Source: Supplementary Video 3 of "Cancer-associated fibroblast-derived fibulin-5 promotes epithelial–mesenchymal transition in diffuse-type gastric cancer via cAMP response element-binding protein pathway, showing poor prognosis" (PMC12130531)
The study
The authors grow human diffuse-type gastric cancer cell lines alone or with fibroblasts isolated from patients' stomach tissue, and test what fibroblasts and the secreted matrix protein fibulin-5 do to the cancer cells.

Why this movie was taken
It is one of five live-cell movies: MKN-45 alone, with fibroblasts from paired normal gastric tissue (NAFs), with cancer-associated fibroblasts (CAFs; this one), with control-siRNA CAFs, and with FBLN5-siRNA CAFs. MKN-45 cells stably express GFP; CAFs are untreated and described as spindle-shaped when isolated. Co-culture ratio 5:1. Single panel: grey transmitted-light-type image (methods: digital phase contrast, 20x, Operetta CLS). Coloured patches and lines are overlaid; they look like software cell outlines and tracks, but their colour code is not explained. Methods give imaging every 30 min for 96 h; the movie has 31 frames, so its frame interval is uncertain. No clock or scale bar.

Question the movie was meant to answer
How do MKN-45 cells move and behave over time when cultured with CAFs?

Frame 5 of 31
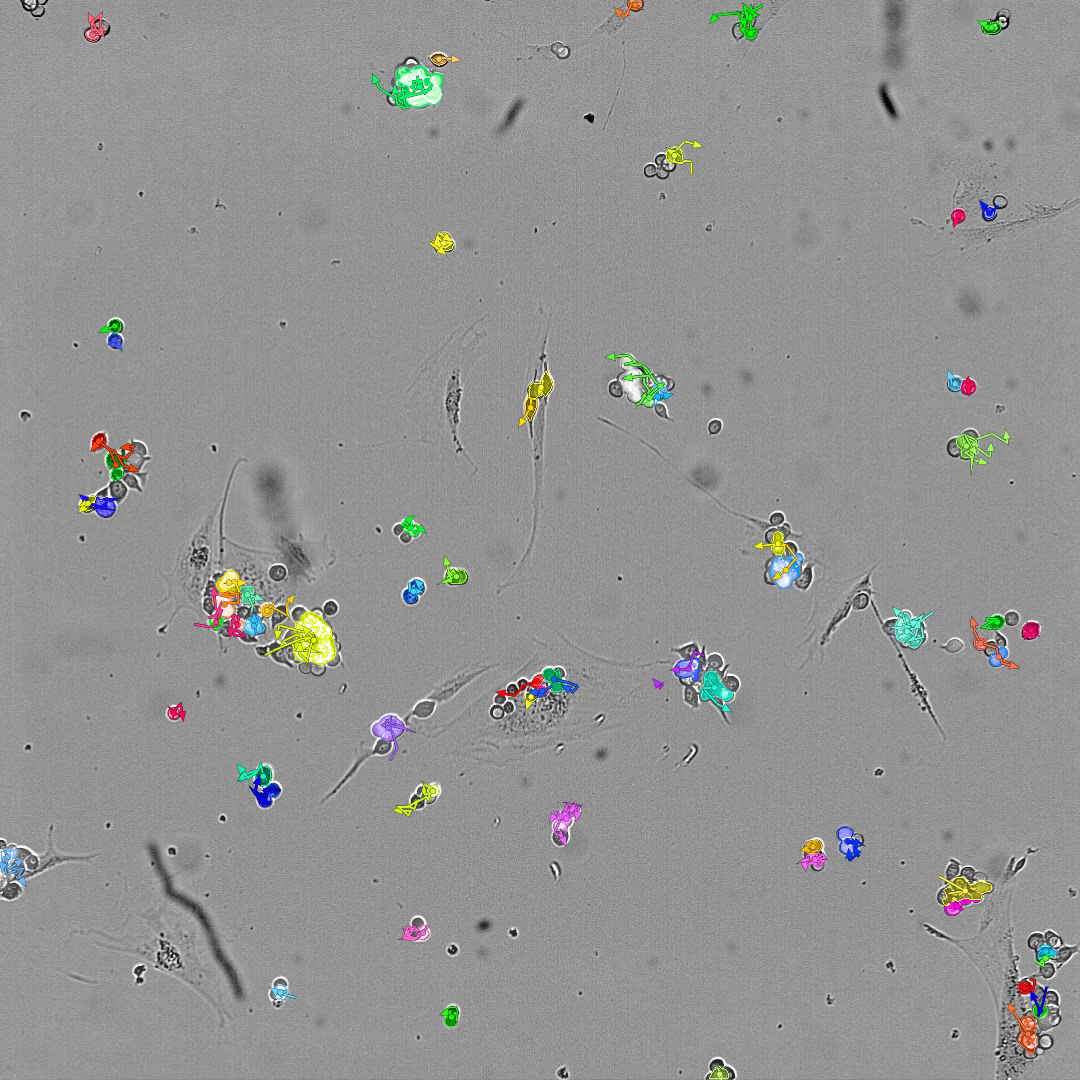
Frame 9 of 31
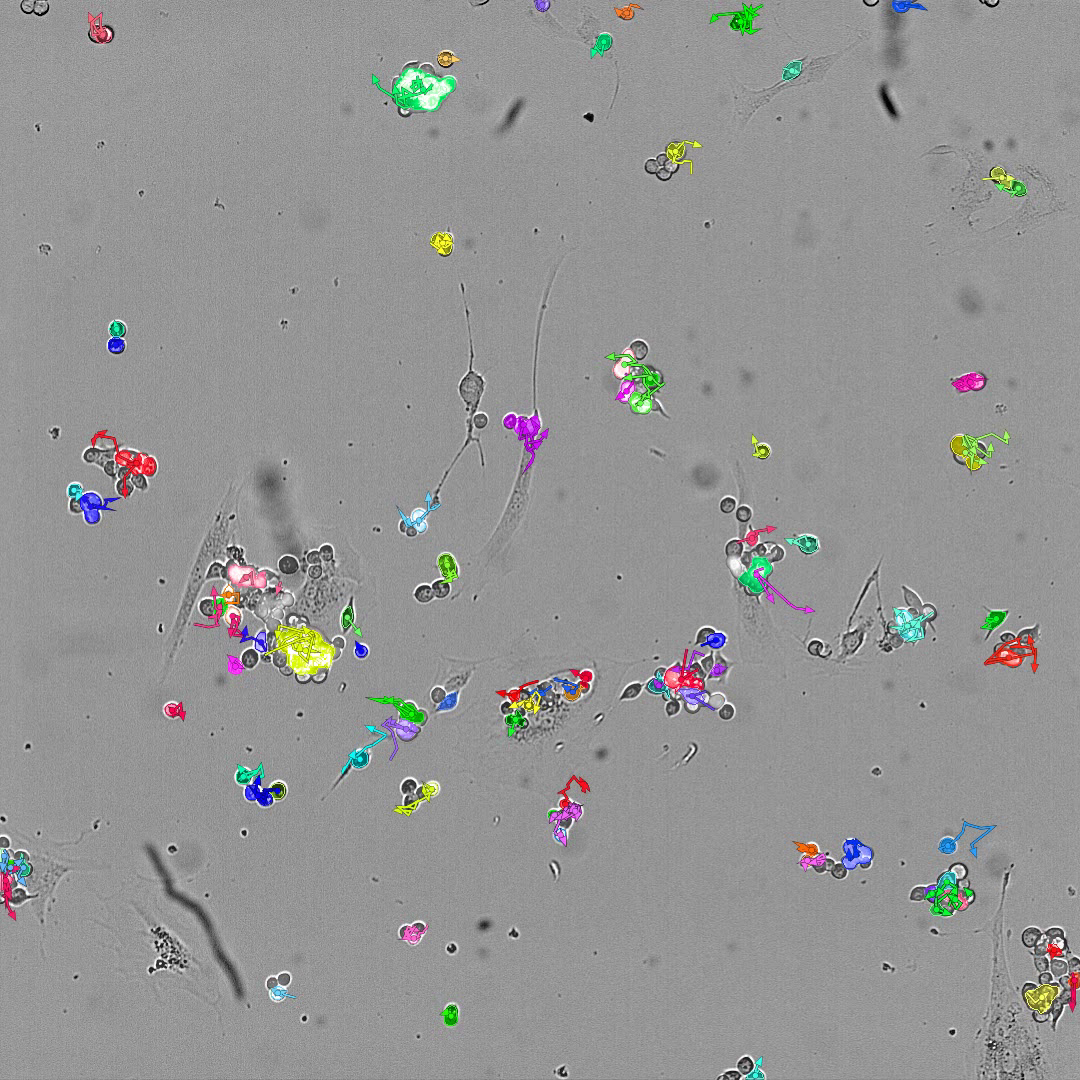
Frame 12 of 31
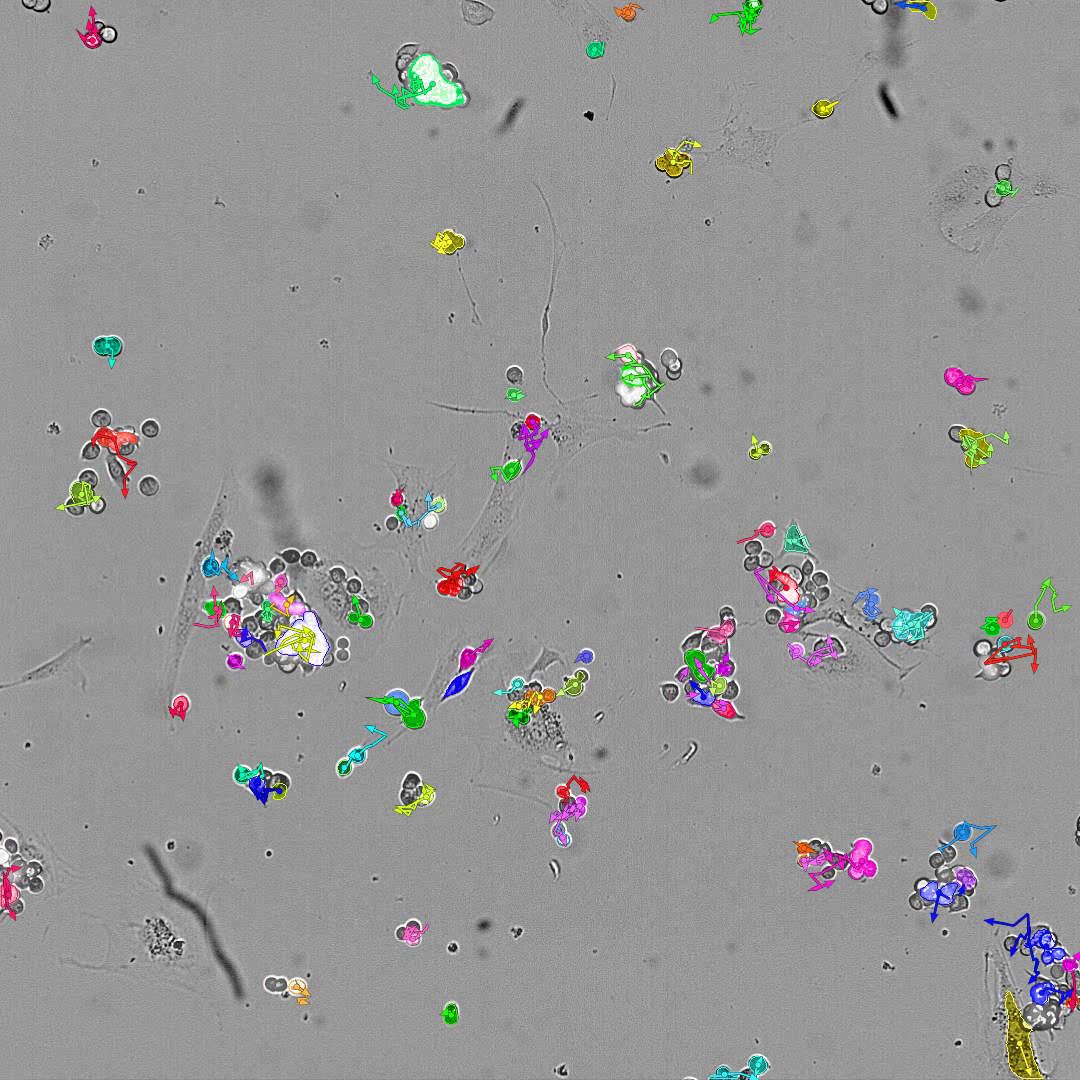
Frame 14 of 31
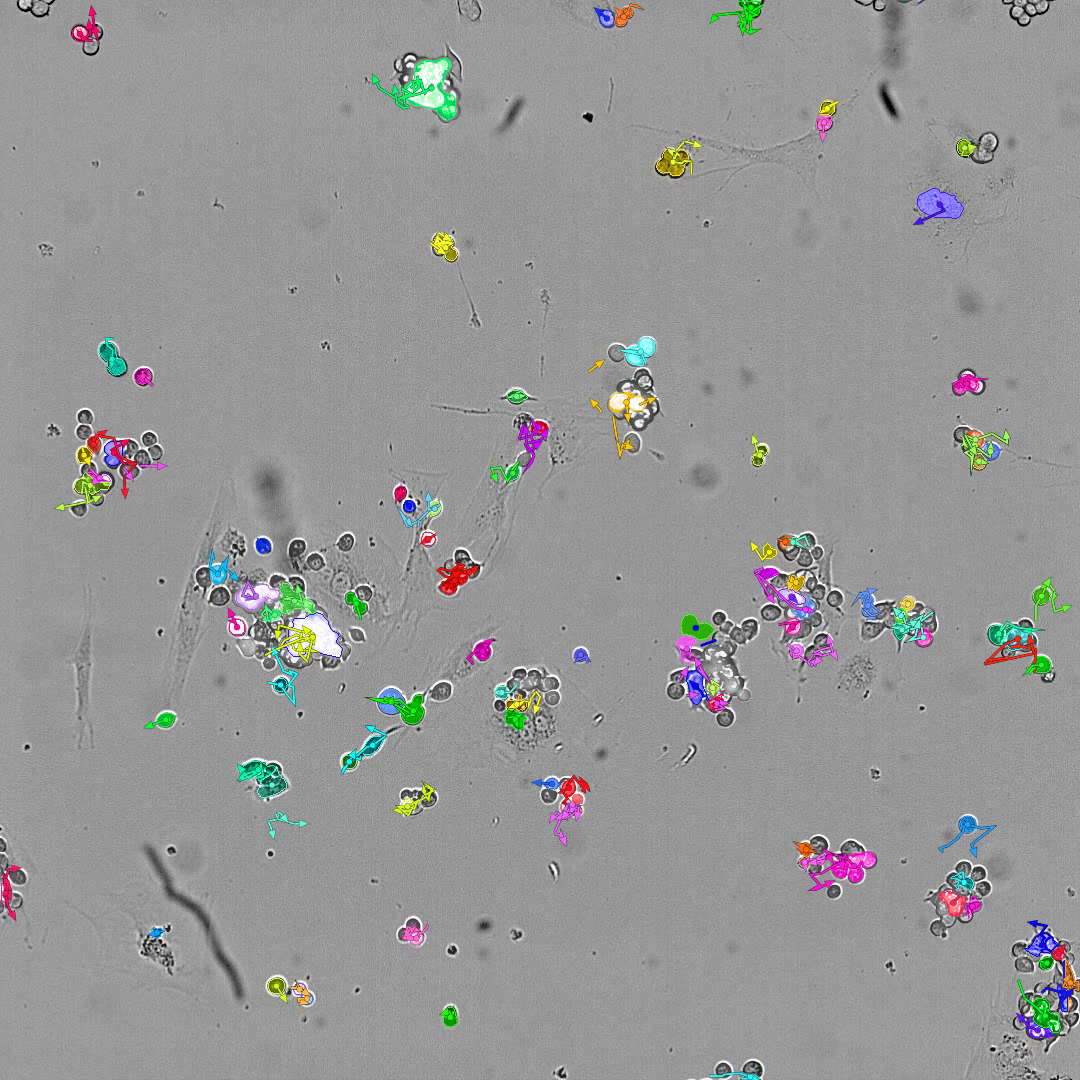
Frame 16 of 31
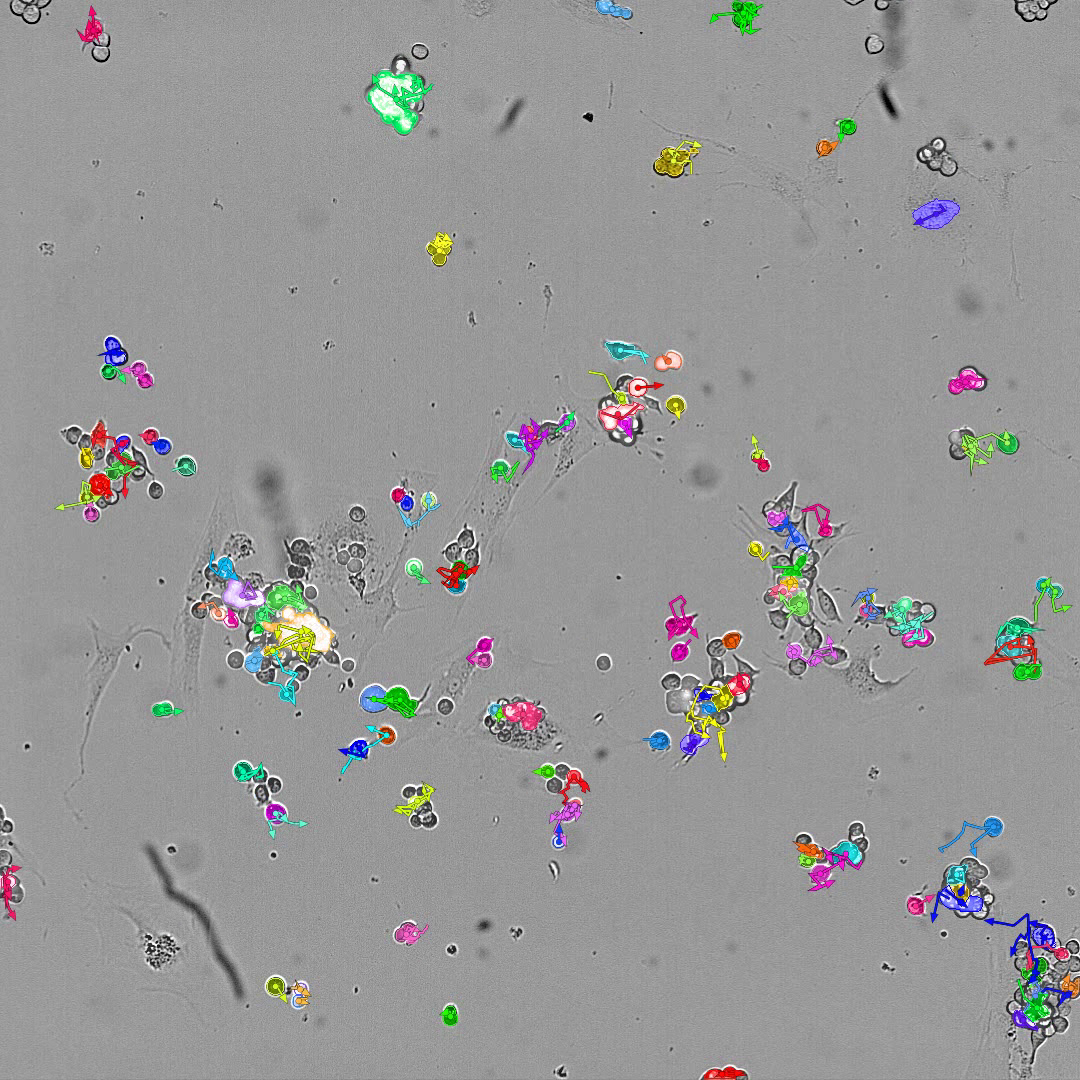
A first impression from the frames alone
A CAF rounding for probable division keeps a tether to cancer cells, and one daughter then spreads among those same cells. Frames: the compact oval CAF hangs on thin beaded processes, one ending at the MKN-45 trio; in the next frame two smaller CAF-like cells replace it, and one spreads among that trio. Established: mitotic cells keep retraction fibres, which can guide spindle orientation and daughter respreading. Inference: a fibre attached at cancer cells could hand the contact to a daughter, so CAF division would keep and multiply stromal contacts rather than lose them. One event, and the division itself is inferred.

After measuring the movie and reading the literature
Dividing fibroblast respreads along its old arm
A tumour fibroblast very probably divides while a thin arm still reaches a few cancer cells, and one of its two daughters spreads back along that arm among them, but another fibroblast in the same movie does the same along an arm that touches no cancer cell, so nothing shows that the cancer cells guide it.

The tests this idea needs cannot be run here: a nuclear and membrane label, short intervals, and many divisions scored by where each fibre ends. What can be counted is small, and it does not favour a cancer-specific effect.

When a spread cell enters mitosis it rounds up but stays moored by thin retraction fibres, and its daughters use these to reclaim the mother's footprint. The first reader proposed that a cancer-associated fibroblast (CAF) moored to cancer cells could so pass the contact to a daughter.

The sequence is real, once. One granular CAF grows a process toward a small MKN-45 group by frame 8. In frame 9 it is a compact oval on beaded processes, one ending beside that group. In frame 10 two smaller granular cells lie at (437,476) and (509,401). The lower is 4 degrees off the mother-to-tip line, and by frames 11-13 it is spread with MKN-45 cells on and beside it. Division is inferred, at about 90%.

The counts are these. Of two events with a tether to a cancer cell, one keeps the contact. In the other, a NAF in Video 2, the nearer daughter lies 49 degrees off the fibre and about 95 px from the withdrawn cluster, though a third fibroblast makes that event ambiguous. Of three events with a visible long fibre, two place a daughter on it; one of those two is a CAF in this movie whose fibre ends on bare substrate, followed at 1 degree. A cancer cell at the tip is therefore not needed.

One measurement cuts the other way, and also against plain fibre guidance: the upper daughter followed neither of the mother's other fibres, 109 and 65 degrees off. So in this one cell the fibre toward cancer cells was used and the others were not. Attraction between cells could explain this too.

Continuity is unseen. An overlay arrow hides the fibre tip in frame 9, and in frame 10 the fibre is gone while the daughter is still 35 px from the nearest cancer-cell pair. About half of nearby positions lie within 30 px of some cell (crude mask).

The simplest account is ordinary fibroblast mitosis in which one daughter reuses the mother's track. Cause is untested. The nearest paper opened is PMC7614879; what remains new is one fibre that ended at cancer cells. The source paper uses the video for MKN-45 speed, and I found no fibroblast division in the text passages, Figs 2, 3 and 5, or Supplementary Fig. 4.

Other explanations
(a) CONTACT-SPECIFIC HAND-OVER: the fibre anchored on cancer cells guides the daughter. For: within this one cell, the fibre ending at cancer cells was followed while the bare upper and side fibres were not. Against: the frame-19 CAF follows a bare fibre at 1 degree; the NAF tether to MKN-45 was lost, with the nearer daughter about 95 px from the withdrawn cluster; only 1 of 2 daughters is involved. About 10%.
(b) ATTRACTION after division: daughter and cancer cells move toward each other whatever the fibres do. For: MKN-45 cells shift toward the daughter between frames 9 and 10, and both daughters end among cancer cells, the upper one off any fibre. Against: the lower daughter is on the fibre line in the first frame. As main cause about 10%; may contribute to the best explanation.
(c) TWO PRE-EXISTING CAFs, an incoming cell, or retraction without division. For: no nuclear label, coarse interval. Against: one granular CAF in frames 1-8, none seen arriving, both new cells share its granular texture. About 10%.
(d) OVERLAY or DRIFT artefact: excluded for the cells, which are uncoloured grey image; drift about 1 px.

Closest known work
Nearest, PMC7614879 (opened at passages), Ganguli et al. 2023. Same: rounded mitotic cells stay on retraction fibres, and daughters respread along them into the mother's footprint. Differs: MCF10A on substrate, no fibroblast-cancer contact. Left as new: only that one fibre ended at cancer cells, in one event.
PMC7619237 (opened at passages): elongated mesenchymal-like cells can keep processes through mitosis. Differs: mainly endothelial, no cancer-cell contact.
PMC10104879 (opened at passages): mitotic cells weaken matrix adhesion and strengthen adhesion to neighbours. Differs: force spectroscopy, mostly HeLa, no respreading along a tether.
PMC7521479 (abstract only): spindle orientation along the interphase axis.
PMC3296689 and PMC10805323 (abstracts only): fibroblast-epithelial contact, no division.
None of six searches returned a fibroblast division passing a cancer-cell contact to a daughter; this is weak evidence of absence.

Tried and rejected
Low-threshold texture segmentation merged cells and background; centroids were retaken in small boxes. The chance estimate counts fibroblasts as targets, so it is only a rough upper guide. In the NAF event frame-8 cells merge in segmentation, so the 49 degree and 95 px values use by-eye points. Main frames 21-23, top right, not counted as a repeat: not rounded, possibly overlapping cells before. Right-hand CAF, frames 7-12: two bodies pre-exist. Video 4 frames 19-20: probably an already divided pair separating.

